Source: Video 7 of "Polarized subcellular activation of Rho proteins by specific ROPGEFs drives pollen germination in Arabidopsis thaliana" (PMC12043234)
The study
The authors film fluorescently tagged ROPGEFs (GEFs, proteins that activate the small GTPases called ROPs) in living pollen grains germinating on solid medium in vitro, and use mutants and altered proteins to test what GEFs do in germination.

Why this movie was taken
It belongs to a set testing which parts of GEF8 matter for where the protein sits in the grain. The pollen (Col-0, wild-type background, according to the matching figure) expresses GEF8 lacking its variable C-terminal region, fused to the yellow fluorescent protein mCitrine and driven by the GEF8 promoter (label: Gef8p::mCit-GEF8ΔC). Yellow shows where this truncated protein is. Single panel, confocal; one grain is centred, with parts of neighbouring grains at the edges. Frames are 30 s apart; the printed clock runs from -15.0 to 5.0 min, with 0 defined by the authors as the first frame with a visibly emerged pollen tube. Scale bar 10 µm.

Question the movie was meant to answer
How is GEF8 without its C-terminus distributed in the pollen grain before and during germination, and does that distribution change over time?

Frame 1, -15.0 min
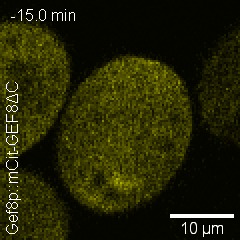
The pollen grain is largely one vegetative cell, which carries the sperm cells and builds the tube that delivers them. To germinate, it must pick one site on its surface and direct secretion and actin there. ROP GTPases at the plasma membrane organise this polarity, and ROPGEFs switch them on by exchanging GDP for GTP through the catalytic PRONE domain. In other work, the variable C-terminus of some pollen ROPGEFs regulates their activity and links them to receptor-like kinases at the membrane. GEF8ΔC lacks this region, so the movie tests whether the protein can still gather at the future germination site.

Fifteen minutes before tube emergence, the grain is intact and GEF8ΔC is spread through its cytoplasm. The mCitrine signal is grainy but broadly even, and neighbouring grains look similarly diffuse. Small dim areas are probably vacuoles or other organelles that exclude the protein. A brighter internal patch near one end lies away from the cell edge, so it may be denser cytoplasm or a nuclear region rather than a membrane domain. The opposite end is slightly brighter toward its margin, but without a distinct cortical cap. No convincing polar domain exists yet, and this frame alone cannot predict the exit site.

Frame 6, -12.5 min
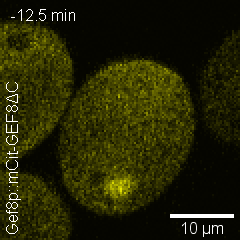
GEF8ΔC is becoming concentrated in one compact region inside the grain, and more weakly across the opposite end. The earlier patch first weakened and spread into a faint streak, then from about -14 min gathered over successive frames into a rounded body 3–4 µm across, now about three times as bright as the typical cytoplasm. Meanwhile the opposite end has risen from about 20% to 30% brighter than mid-grain. That second enrichment is several micrometres deep and has no line along the plasma membrane, so it probably marks cytoplasm rich in vesicles or poor in large organelles, though weak binding there could be hidden. Neighbouring grains show no focus as compact as the body.

The body sits a few micrometres inside the cell edge with dimmer cytoplasm between, so it is not a cortical cap of the kind expected if GEF8 were recruited to the plasma membrane at the germination site. Moving cytoplasm may be packing the protein into an organelle-poor pocket beside the dark, probably vacuolar, compartment. The vegetative nucleus moving into the optical section is another possibility. No nuclear or membrane marker separates these options, and whether either enrichment relates to the future exit site remains open.

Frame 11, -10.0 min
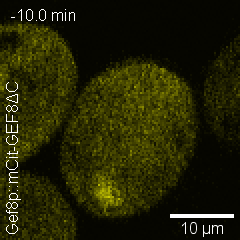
GEF8ΔC stays concentrated in the same internal body, which is now moving and changing shape rather than spreading along the plasma membrane. The body held its place until about -11.5 min. It then shifted roughly 2–3 µm relative to the grain, partly toward the cell edge and partly sideways, and stretched from a rounded to an oblong form. A zone of dimmer cytoplasm about 2 µm wide still separates it from the edge, so the protein has not formed a cortical cap.

Its persistence over several minutes argues against a fleeting swirl of cytoplasm. A drift of a micrometre or two per minute is slow for free cytoplasmic streaming, and would fit a deformable vegetative nucleus or a protein-rich pocket pushed by neighbouring vacuoles, perhaps along actin. Tilting through the optical section could also alter its outline.

The broad enrichment at the opposite end holds near 30% above mid-grain until -11 min and is slipping to about 20% now, still without a membrane line. In other work, vesicles gather temporarily beneath the future exit site in many Arabidopsis grains 12 to 9 min before germination (PMC4404733). A similar gathering could produce this bias, but no vesicle marker tests it here.

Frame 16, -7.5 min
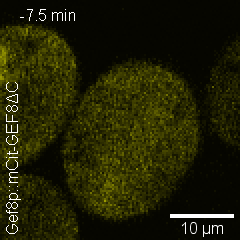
GEF8ΔC loses both of its concentrations and returns to a nearly even spread through the cytoplasm. The bright body weakened from -9.5 min and was almost gone by -8.5 min, fading where it lay. Only a faint, broad enrichment is present there at -8.0 and -7.5 min. No signal built up at the nearby plasma membrane as it faded, so the body was not a store visibly feeding a cortical domain. The opposite end faded more gradually, from about 20% brighter than mid-grain at -10 min to about 5% now. That early bias was therefore temporary, as expected of cytoplasm or vesicles that gather and disperse rather than a stable domain.

The body probably moved out of the thin optical section, or moving cytoplasm dispersed the protein; one plane cannot separate these. Dim areas, probably vacuoles, also shift along the grain's flanks, so the interior is still rearranging. A neighbouring grain now has a bright internal patch of its own, which suggests that such foci are a general feature of the pollen cytoplasm or nucleus rather than a germination-site marker. With 7.5 minutes left before emergence, GEF8ΔC still marks no exit site.

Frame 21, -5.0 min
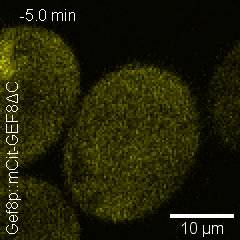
Most GEF8ΔC remains spread through the grain's cytoplasm five minutes before emergence, but a weak bias toward the end opposite the former bright body is returning. From -6.0 min that end is again 10–15% brighter than mid-grain, mostly within about 4 µm of the margin. It still grades inward without the thin line expected of a membrane domain, so gathering cytoplasm or vesicles explains it more simply, although a weak start to polarisation cannot be excluded.

At the other end, the faint enrichment left where the internal body faded has persisted as a broad, weak zone and now lies nearer the adjacent end of the grain. It also blends into the surrounding cytoplasm. With both ends slightly favoured, the exit site is not yet clear.

The neighbouring grain's internal patch dims briefly, then brightens and changes shape from -6.5 min onward while staying inside the cell. That strengthens the view that such foci reflect the nucleus or moving cytoplasm. Dim, probably vacuolar areas still shift along the central grain's flank, so its interior is active although GEF8ΔC is not strongly polarised.

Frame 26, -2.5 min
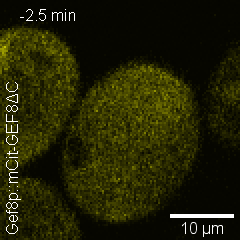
GEF8ΔC is gathering again toward the end opposite the former bright body, while the weak zone at the other end loses most of its contrast. The bias there grows from about 12% above mid-grain at -4.5 min to about 23% at -4.0 and 29% now, and spreads from a shallow band to several micrometres deep. It regains the strength and place it had from about -12.5 to -11 min, so this end of the grain attracts GEF8ΔC repeatedly. It forms no thin line at the plasma membrane, so it still looks more like vesicle-rich or organelle-poor cytoplasm, or nucleus entering the optical section, than a stable domain of membrane-bound GEF8ΔC. In other work, vesicles gather beneath the future exit site in many grains again 6 to 3 min before germination (PMC4404733), which would fit a second gathering.

On the grain's flank, a dim area 3–4 µm across becomes sharply outlined at -4.5 min and then persists with changing shape, as expected of a vacuole that excludes the protein. Vacuole movement or growth could displace cytoplasm toward the far side. The recurrence makes this end a candidate exit site, but no bulge is clear yet.

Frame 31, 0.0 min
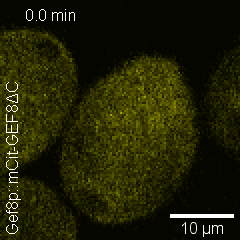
The grain is germinating: its wall and plasma membrane bulge at the end where GEF8ΔC was already broadly enriched. That end creeps outward by about 0.5–0.8 µm between -2.0 and -1.0 min, then accelerates to about 1.4 µm at -0.5 min and 2 µm at 0 min, when it forms a blunt shoulder. Turgor is probably pushing out a locally weakened wall while secretion adds membrane and wall material.

GEF8ΔC still forms no sharp cap at the bulge. The exit end stays 25–30% brighter than mid-grain through -0.5 min and about 20% at 0 min, so its bias does not sharpen as the wall yields. It extends several micrometres back into the grain, and at 0 min the emerging edge is no brighter than the cytoplasm behind it. Cytoplasm gathering at the exit end explains this better than membrane recruitment, though weak binding could be hidden. The earlier bright body lay toward the other end, so it did not mark the exit site.

The flank vacuole loses its sharp outline by -1.5 min but remains as a dim zone through 0 min. Another dim area appears near the rear from -1.5 min and is clearest at -0.5 min. Both are visible together, so the rear one is probably a separate vacuole or another lobe of a larger compartment, not the flank vacuole carried backward.

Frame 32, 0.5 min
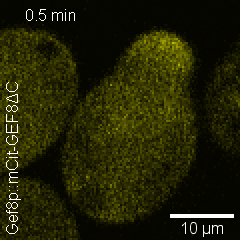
The pollen tube breaks out abruptly. The bulge that had crept out to about 2 µm over roughly two minutes becomes a blunt, rounded tube about 4 µm further forward within 30 s. That jump, about 8 µm/min against 1–2 µm/min just before, suggests the wall suddenly yielded to turgor, with cytoplasm pushed into the opening and secretion probably supplying new membrane and wall. The tube is already 10–11 µm wide, about half the grain's width, so a broad patch of wall gave way. The rear of the grain stays in place, so this is outgrowth rather than the whole cell shifting.

GEF8ΔC moves forward with the cytoplasm and is now brightest in the tube's dome, up to about twice the signal of the grain body and slightly skewed to one side, while the tube base is dimmer. The enrichment is several micrometres deep with no thin line at the plasma membrane. A vesicle-rich apex that excludes large organelles, as in growing tubes generally, could leave more room for soluble protein there. Weak binding to the apical membrane or vesicles remains possible. The exit end was broadly enriched beforehand, but this narrower apical concentration appeared only with outgrowth.

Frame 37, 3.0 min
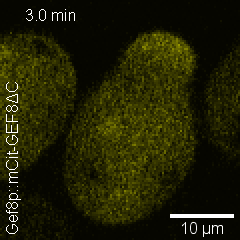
The new tube pauses after its sudden emergence, yet its apex keeps GEF8ΔC enriched. From 0.5 to 3.0 min the tip advances by less than about 0.5 µm and the dome barely widens. The initial yielding probably eased the mechanical imbalance, and further growth may await wall loosening and organised secretion. A pause is not unusual: in other work, germinating Arabidopsis pollen shows little or no gain in tube area for about 12 min (PMC4404733).

The apical signal falls from its peak at 0.5 min, spreads across the dome and shortens into a band about 3–4 µm deep by 1.5–2.5 min, about 1.6 times as bright as the grain body. Dimmer cytoplasm lies behind it. Its persistence without elongation argues against simple carry-over by the forward surge. A maintained vesicle-rich, organelle-poor apex, or weak binding there, would fit better, though no thin membrane line appears.

Inside the grain, the rear half dims by 1.5–2.0 min while two broad patches form mid-grain; one becomes compact at 2.0 min, weakens, and is visible again at 3.0 min, so internal redistribution continues. One neighbouring grain abruptly loses about two thirds of its signal between 1.5 and 2.0 min. Signal in the surrounding medium rises briefly at the same moment, so that grain probably burst and released its contents.

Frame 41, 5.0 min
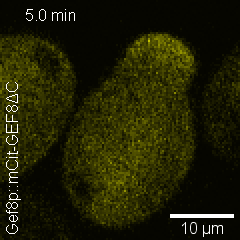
The new tube still does not elongate, but its apex keeps GEF8ΔC enriched through the whole pause. From 3.0 to 5.0 min the tip-to-rear length changes by less than about 0.5 µm. From 3.5 min the apical signal strengthens slightly, from about 1.6 to 1.8–1.9 times the grain body, and peaks 1–2 µm inside the dome's margin. One shoulder is often a little brighter, as it already was at 2.0–2.5 min. That leaves room for weak binding to apical membrane or vesicles, though the signal still grades into the cytoplasm without a sharp membrane line.

The grain's interior keeps reorganising: the compact patch seen at 3.0 min disperses by 4.0 min, and the rear, dim earlier in the pause, regains signal until it matches mid-grain. A probable vacuole near the rear flank blurs, and a dim area is outlined there again at 5.0 min, perhaps confining cytoplasm beside it.

Overall, GEF8ΔC formed no stable cortical domain before emergence. It did favour the eventual exit end beforehand, broadly and in two episodes, before about -9 min and again from about -6 min, and became concentrated at the apex only with outgrowth. The truncated protein can therefore accumulate on the correct side without visibly forming a sharp membrane mark, although attributing that to the missing C-terminus requires comparison with full-length GEF8.

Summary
A germinating pollen grain must choose one site, direct secretion there and let turgor push a tube through the wall. ROPGEFs help by activating ROP GTPases at the plasma membrane. GEF8ΔC, which lacks the variable C-terminus, stayed mainly in the cytoplasm throughout, but its distribution was not uniform. The end that later produced the tube was broadly 20–30% brighter than mid-grain until about -10 min, lost this bias by -7.5 min, and regained it from -6 to -2.5 min. Near the other end the protein gathered from about -14 min into an internal body 3–4 µm across, which shifted, stretched and faded by -8.5 min without feeding a cortical domain. Probable vacuoles meanwhile rearranged the cytoplasm. The wall began to creep outward at about -2 min and projected about 2 µm at 0 min. It then jumped about 4 µm by 0.5 min, probably as it yielded to turgor. GEF8ΔC became clearly enriched in the apex, at up to about twice the grain body. The tube then barely elongated until 5.0 min, yet the enrichment persisted, probably through a vesicle-rich apex, weak binding, or both.

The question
GEF8ΔC is mostly cytoplasmic before germination, and its distribution does change. The bright body at -10.0 min is internal and near the end opposite the exit. A broad enrichment at the exit end comes, goes and returns before the bulge, but it is weak, several micrometres deep and without a membrane line. Clear apical enrichment appears at 0.5 min and remains at 5.0 min. In the companion movie of full-length GEF8, one grain shows a similar broad bias toward the exit end, plus a thin bright line along the cell edge at about -14 to -10 min that fades, near but not exactly at the exit. No such line appears with GEF8ΔC, which fits a role for the C-terminus in membrane recruitment but not in the broad bias. This compares one grain of each, without a membrane marker or volume reference, and one optical plane could miss a weak or out-of-plane domain.

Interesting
1. GEF8ΔC stays tip-enriched during a pause of more than four minutes, and the exit end is favoured in two episodes beforehand. The remaining protein, including PRONE, might bind ROPs or vesicles weakly, or soluble protein may simply fill organelle-poor cytoplasm. In other work, vesicles gather temporarily beneath the future exit site before Arabidopsis pollen germinates (PMC4404733), so the bias might follow them. The enrichments are clear; their cause is uncertain. Co-expressing a free fluorescent protein for ratio imaging, with a vesicle marker and photobleaching recovery at the tip, would separate these.

2. Emergence is slow bulging, then a step of about 4 µm within 30 s, then almost no growth. Sudden wall yielding followed by slow assembly of the growth machinery could explain it, and a lag of about 12 min after emergence is known from other work (PMC4404733). I am confident of the step but not the mechanism, and only one grain shows it. Faster imaging with wall and secretion markers, at different medium osmolarities, would test this.

3. An internal GEF8ΔC body forms, moves and disappears, and a neighbouring grain shows a similar focus. It could be the vegetative nucleus, an organelle-poor pocket or a protein assembly. Its identity is unknown. Z-stacks with nuclear and vacuolar markers, compared with free mCitrine and full-length GEF8, would identify it.

